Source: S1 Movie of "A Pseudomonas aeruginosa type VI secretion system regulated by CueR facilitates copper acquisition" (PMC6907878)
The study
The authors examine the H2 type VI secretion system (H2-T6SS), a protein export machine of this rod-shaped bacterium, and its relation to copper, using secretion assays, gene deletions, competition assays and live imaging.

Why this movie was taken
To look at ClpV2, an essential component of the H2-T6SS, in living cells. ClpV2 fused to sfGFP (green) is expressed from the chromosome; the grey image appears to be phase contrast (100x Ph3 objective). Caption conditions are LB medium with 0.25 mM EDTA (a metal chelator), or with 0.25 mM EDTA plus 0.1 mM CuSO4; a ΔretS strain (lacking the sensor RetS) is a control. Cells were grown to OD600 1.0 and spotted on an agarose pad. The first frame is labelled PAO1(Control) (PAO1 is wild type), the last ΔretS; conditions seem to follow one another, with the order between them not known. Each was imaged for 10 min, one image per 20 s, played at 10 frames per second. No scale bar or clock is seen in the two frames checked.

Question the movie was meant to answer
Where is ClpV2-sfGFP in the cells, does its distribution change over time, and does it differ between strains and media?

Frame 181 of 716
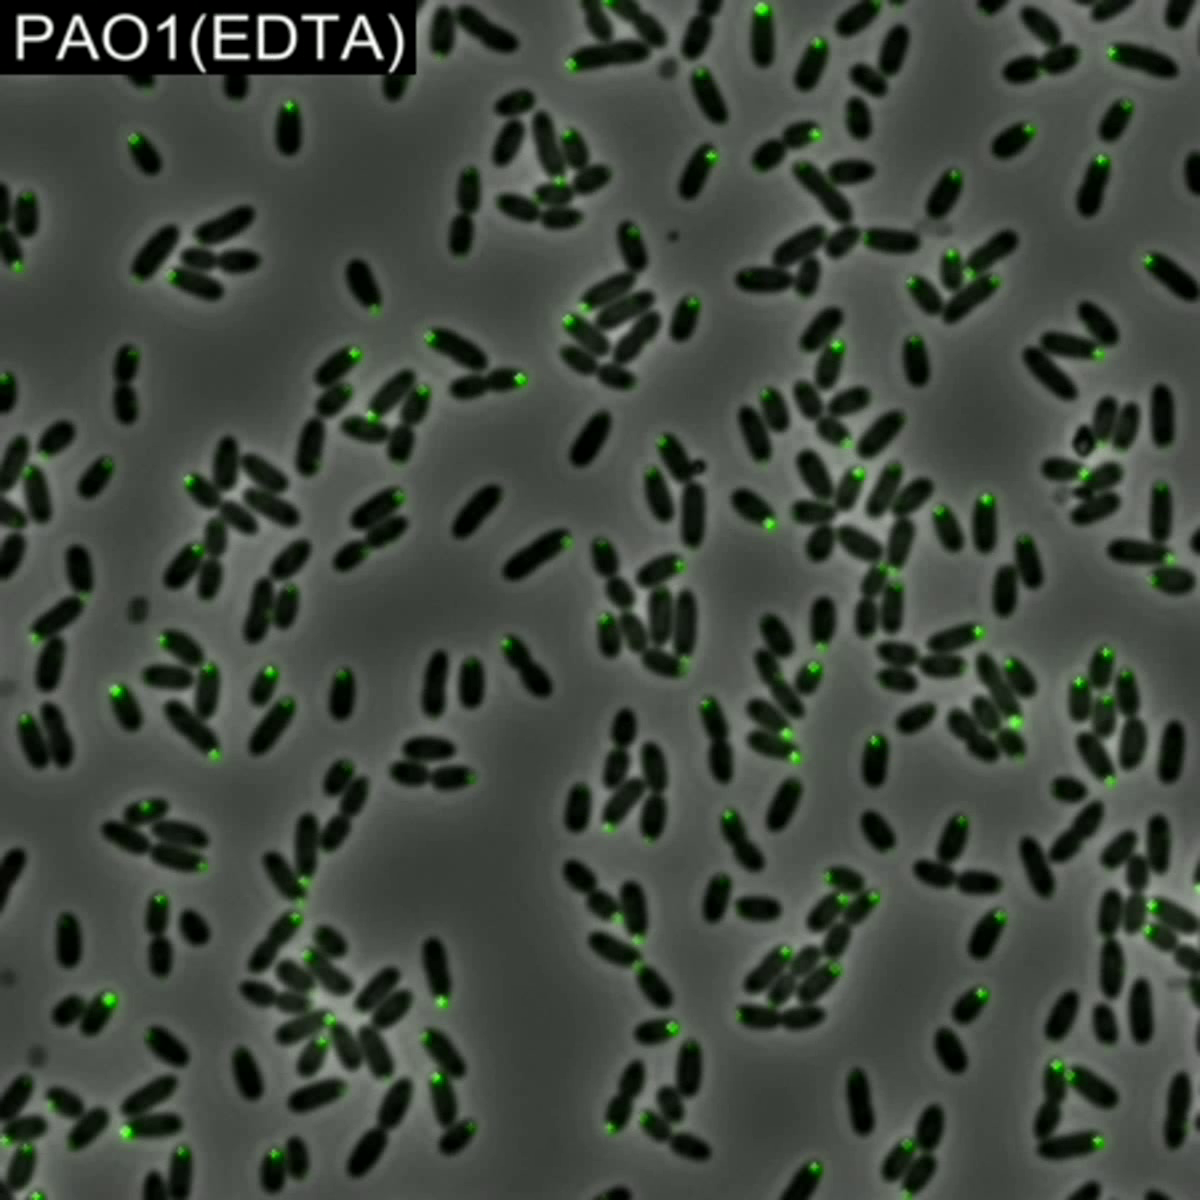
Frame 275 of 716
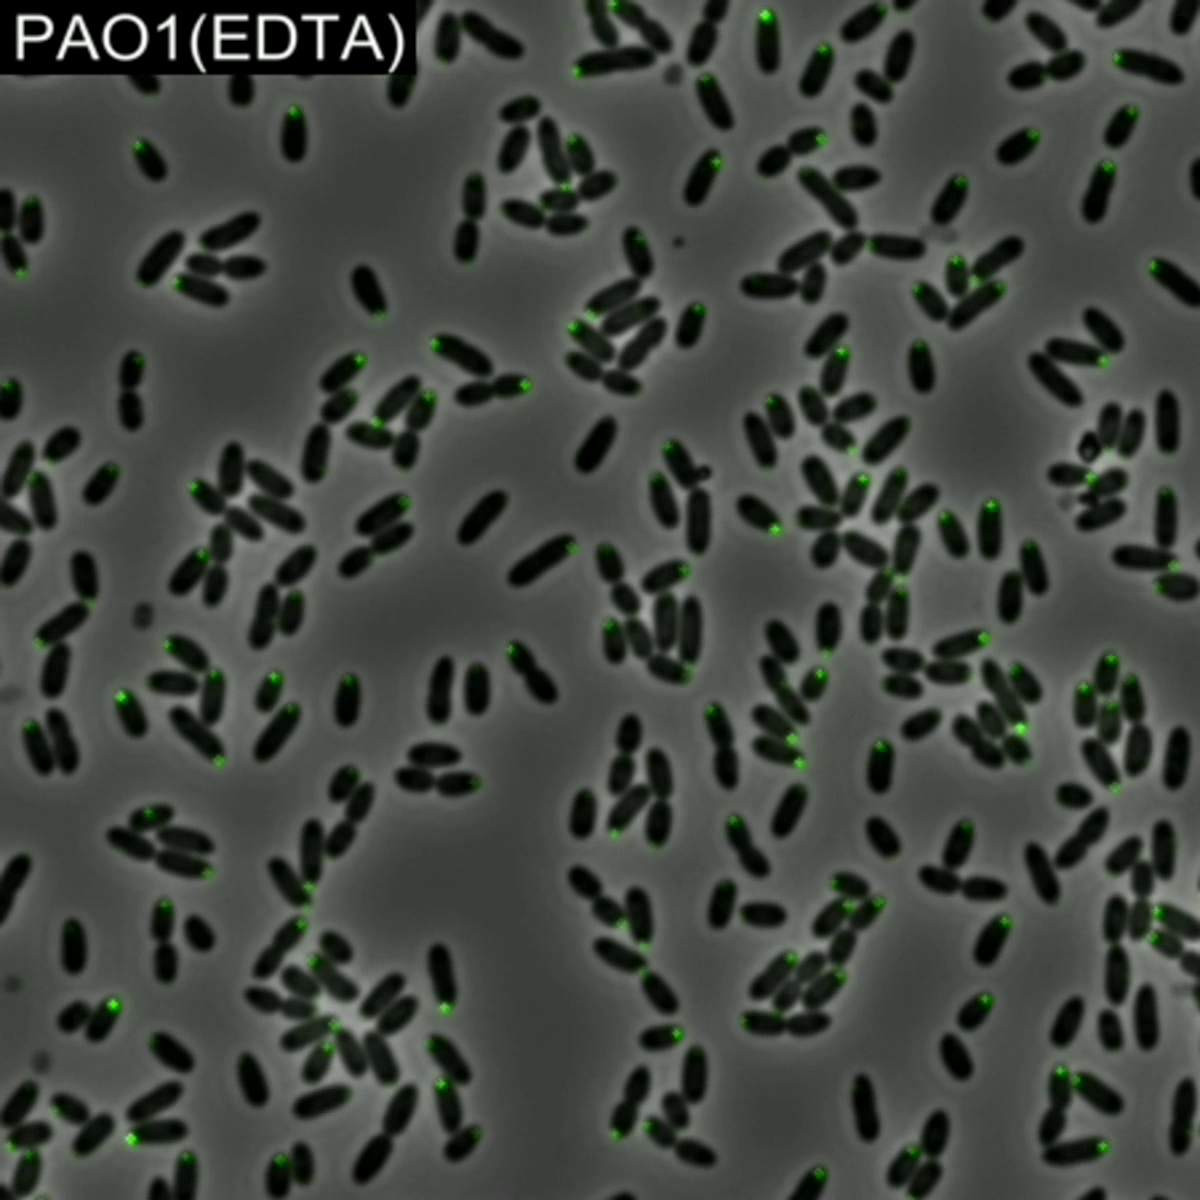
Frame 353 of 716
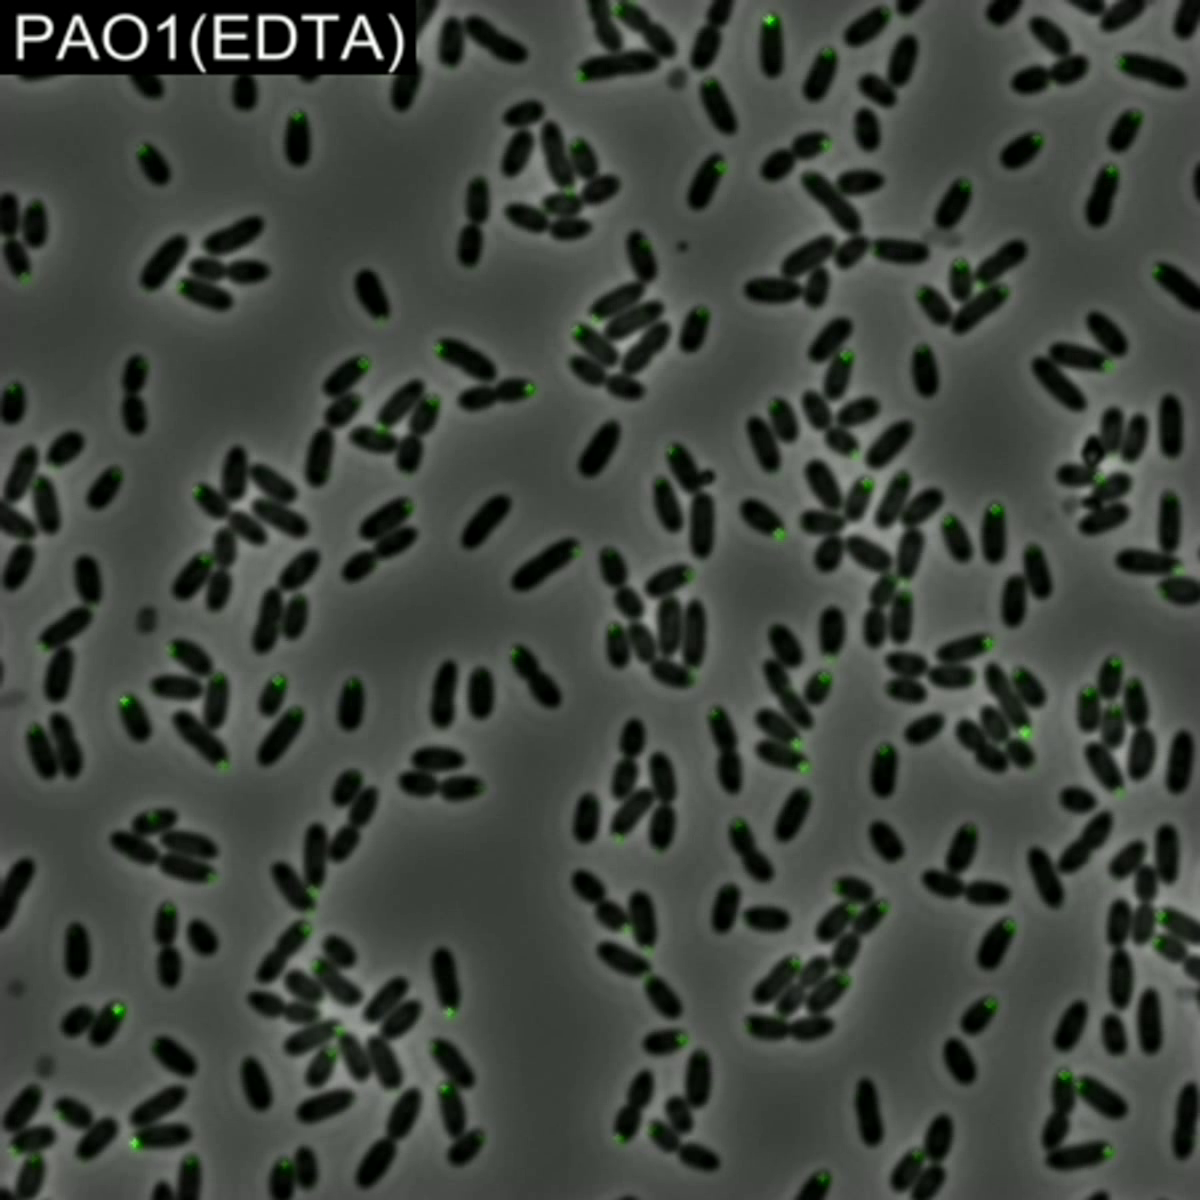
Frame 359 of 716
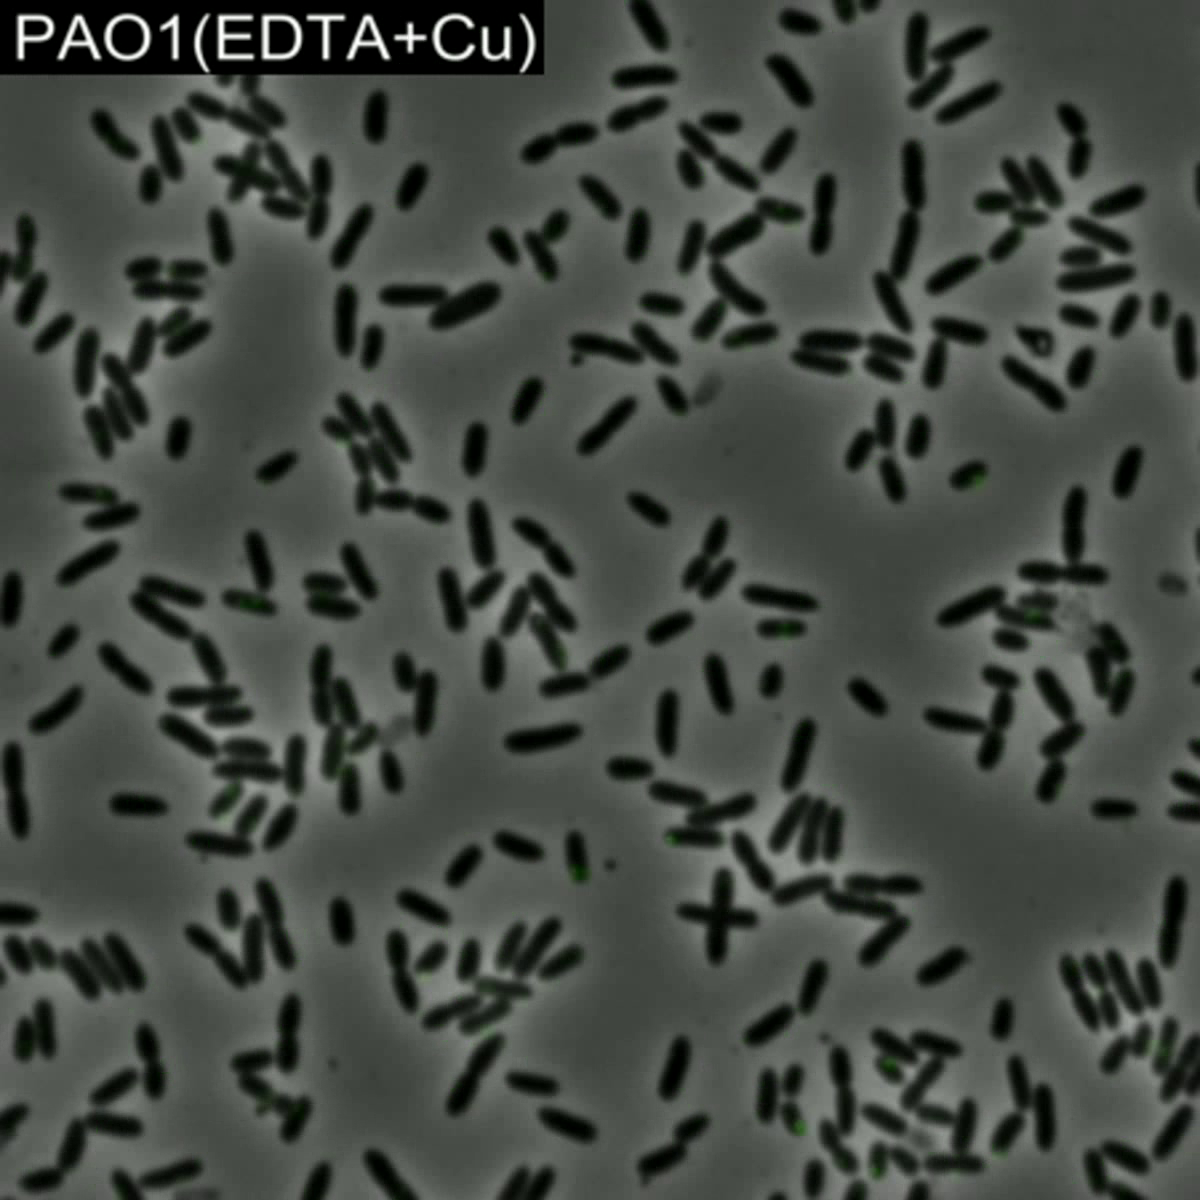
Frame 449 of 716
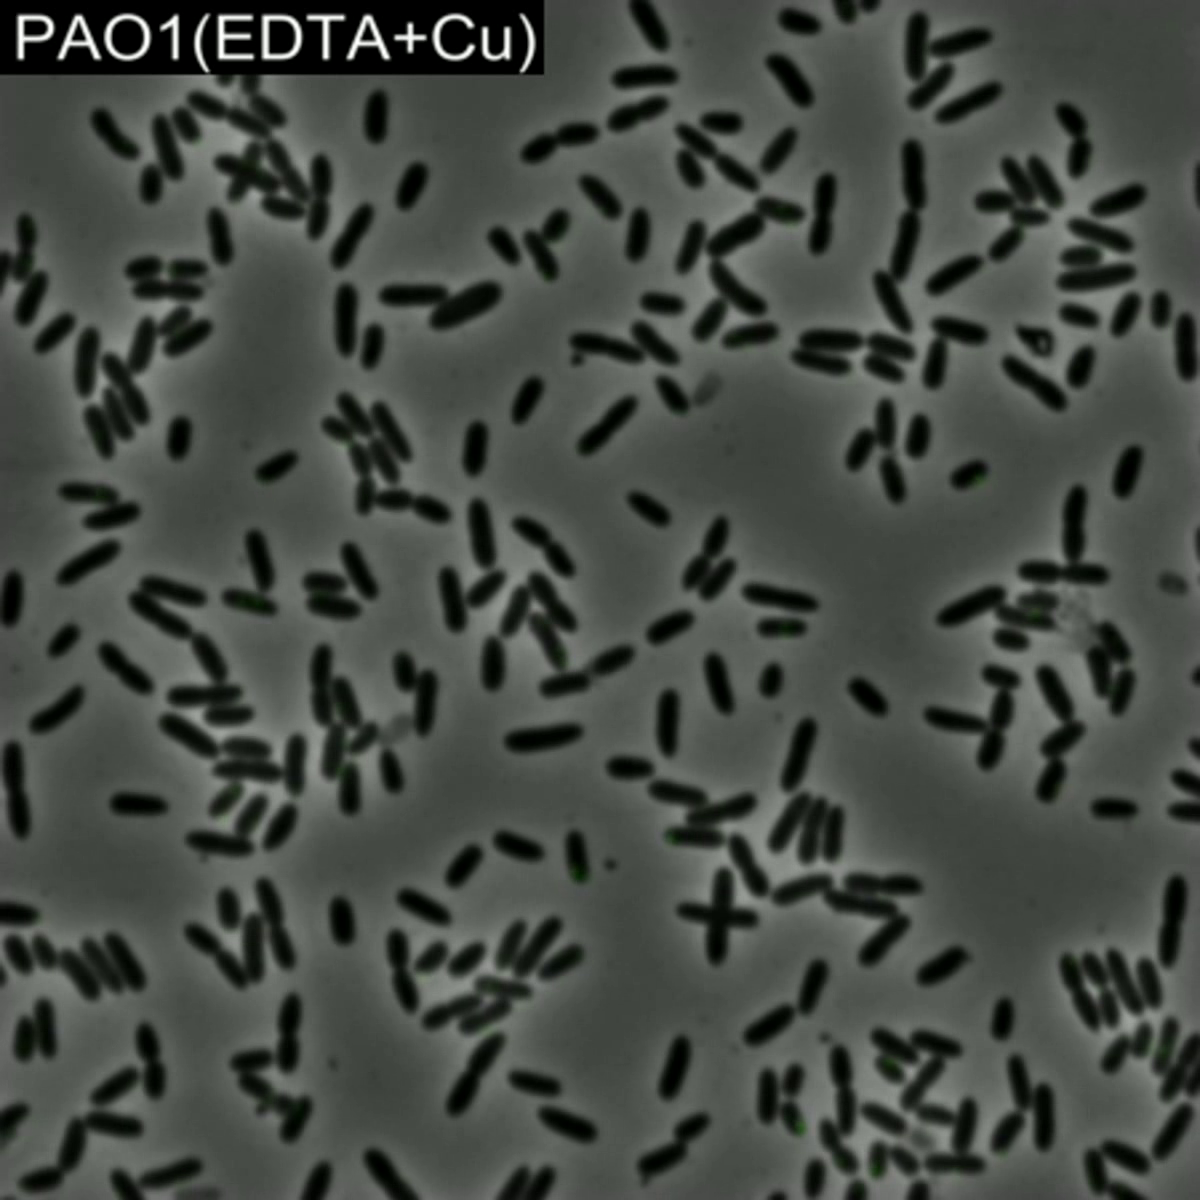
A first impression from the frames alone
ClpV2 foci stay fixed at one pole for almost 10 min, without the appearance and loss expected of sheath recycling. Seen in frames: the same rods keep the same polar focus through each condition, dark rods stay dark, and the foci fade together. Established: in actively firing type VI systems, ClpV foci come and go over minutes or less as contracted sheaths are dismantled. Inference: most of these foci are a long-lived pool, perhaps ClpV2 held at a stable assembly, a stalled contracted sheath, or inactive protein at the pole. Focus number would then report abundance, not secretion rate. Cells on the pad hardly grow, so low energy could also have frozen the machinery.

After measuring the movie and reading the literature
Bright secretion-machine spots persist for ten minutes
Bright ClpV2 spots, which the paper counts as "active" secretion machines, stay at the same cell end for over nine minutes and only fade (413 of 414 isolated spots, the other having moved with its cell), so they may report where the protein is held rather than machines that are firing; what holds it there was not tested.

The tests that would say what these foci are (photobleaching, sheath or tssM2 deletion with the fusion, sheath co-label, rich pads) are absent from the paper's three movies, so cause is untested. Persistence can be measured.

A type VI machine contracts a sheath that ClpV then dismantles. H1 sheaths in P. aeruginosa last about 140 s, and dynamic ClpV2 foci have been used as a sign of H2 firing in ΔretS cells on rich agarose. If the foci here marked repeated firing, many should come and go within ten minutes.

The bright ones do not. Each condition holds about 30 real images. Across EDTA, ΔretS, EDTA+Zn and EDTA+Ca, 413 of 414 isolated bright foci stayed above half of the shared fade at every image; the exception is a cell that swung round with its focus. No new focus appeared, though 100 of 100 inserted gains and 60 of 60 inserted blinks were found. In well-separated EDTA cells, 44 of 44 focus-bearing cells had one focus, always near a pole.

Some measurements cut the other way. Of 121 dim foci in these recordings, 17 fell below half, mostly late and near the display floor, so nothing is claimed for dim foci. ΔcueR is looser: 76 of 77 isolated bright foci persist but one roams, 3 of 98 bright foci overall dropped, 42% lie outside the extreme poles, and only 19 of 25 inserted gains were found. S2 EDTA is the same recording as S1 EDTA and adds nothing.

The first reader's interpretation is partly supported: a long-lived pool is the best reading, its identity open. I lean to a polar deposit or anchor of the fusion. Fusion protein rises where foci are common, the fusion is plasmid-integrated, apparently beside native clpV2 (inference), and a Burkholderia ClpV makes polar foci without its secretion cluster. Stalled machinery is a close rival: PBS pad, room temperature, 0-2% lengthening.

The figures showing this experiment (Figs 2C, 3C, S5) score focus-bearing cells as "T6SS activated" and plot no turnover. On these data such counts record concentrated ClpV2 and need not record firing. The secretion assays are separate and unaffected. The nearest paper I opened, PMC11323562, discarded ClpV2 tracks over two minutes, so specialists may already distrust long-lived spots. What remains new is the count, a measured caution rather than a new mechanism.

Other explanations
1. Stalled contracted sheaths or frozen machines: about 28%. Untested. For: PBS pad, room temperature, 0-2% lengthening; ΔretS on LB agarose at 30 °C has dynamic H2 sheaths and ClpV2 foci. Against: nothing decisive; the one roaming ΔcueR focus could diffuse without energy.

2. A stable working H2 platform at the pole: about 12%. Untested. For: polar and durable. Against: H2 sheaths are described as dynamic in the same species.

3. Firing faster than 20 s at the same site, or steady exchange in a constant spot: about 12%. Exchange cannot be tested here. Against firing: step-to-step scatter is only about 5%; H1 sheaths last about 140 s.

4. Artefact (repeated frames, drift, bleed-through): below 3%. Images change, inserted events are found, a moved cell is found, and bright foci are absent in control and nearly absent with copper.

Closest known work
Nearest: PMC11323562 (opened in passages). Same species and protein (ClpV2-mNG), ΔretS and wild type. Differs: H2 sheaths and ClpV2 foci described as dynamic, on LB agarose at 30 °C. Its Methods exclude ClpV2 tracks longer than 12 frames (2 min), which suggests (my inference) that long-lived tracks were met or expected and not counted as activity; the passages do not describe them. Left as new: a count of how persistent the foci are in movies where they were scored as activated.

PMC6394029 (opened): Burkholderia ClpV-5-sfGFP makes polar foci without T6SS-5 proteins, and cites these foci as less dynamic than ClpV-1. Same: polar ClpV spots need not mean secretion. Differs: species, system, fixed intracellular bacteria, constitutive promoter.

PMC6657622 (opened in passages): H1 TssB sheaths last about 140 s; TssK foci turn static in ΔpppA. Differs: H1, another protein.

PMC8855297 (opened in passages): H2 regulation; nothing on ClpV2 foci in the passages returned.

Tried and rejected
Apparent losses and gains in the first pass: not accepted as turnover; in the viewed cases the focus shifts with its cell, is crowded or fades.

"All foci persist": narrowed to bright foci, because 17 of 121 dim ones in the four recordings and 16 of 76 in ΔcueR fell below half.

S2 EDTA as a replicate: rejected, same recording.

Release into the cytoplasm as the cause of fading: not supported, diffuse signal falls too, but clipping prevents a strict test.

ΔcueR as simply the same: rejected. About 42% of its foci lie outside the extreme poles, 6 of 57 segmented cells hold two or more, fading is faster (to 0.31) and one focus roams.

Searches for polar aggregates and static ClpV foci gave no direct earlier report for ClpV2.

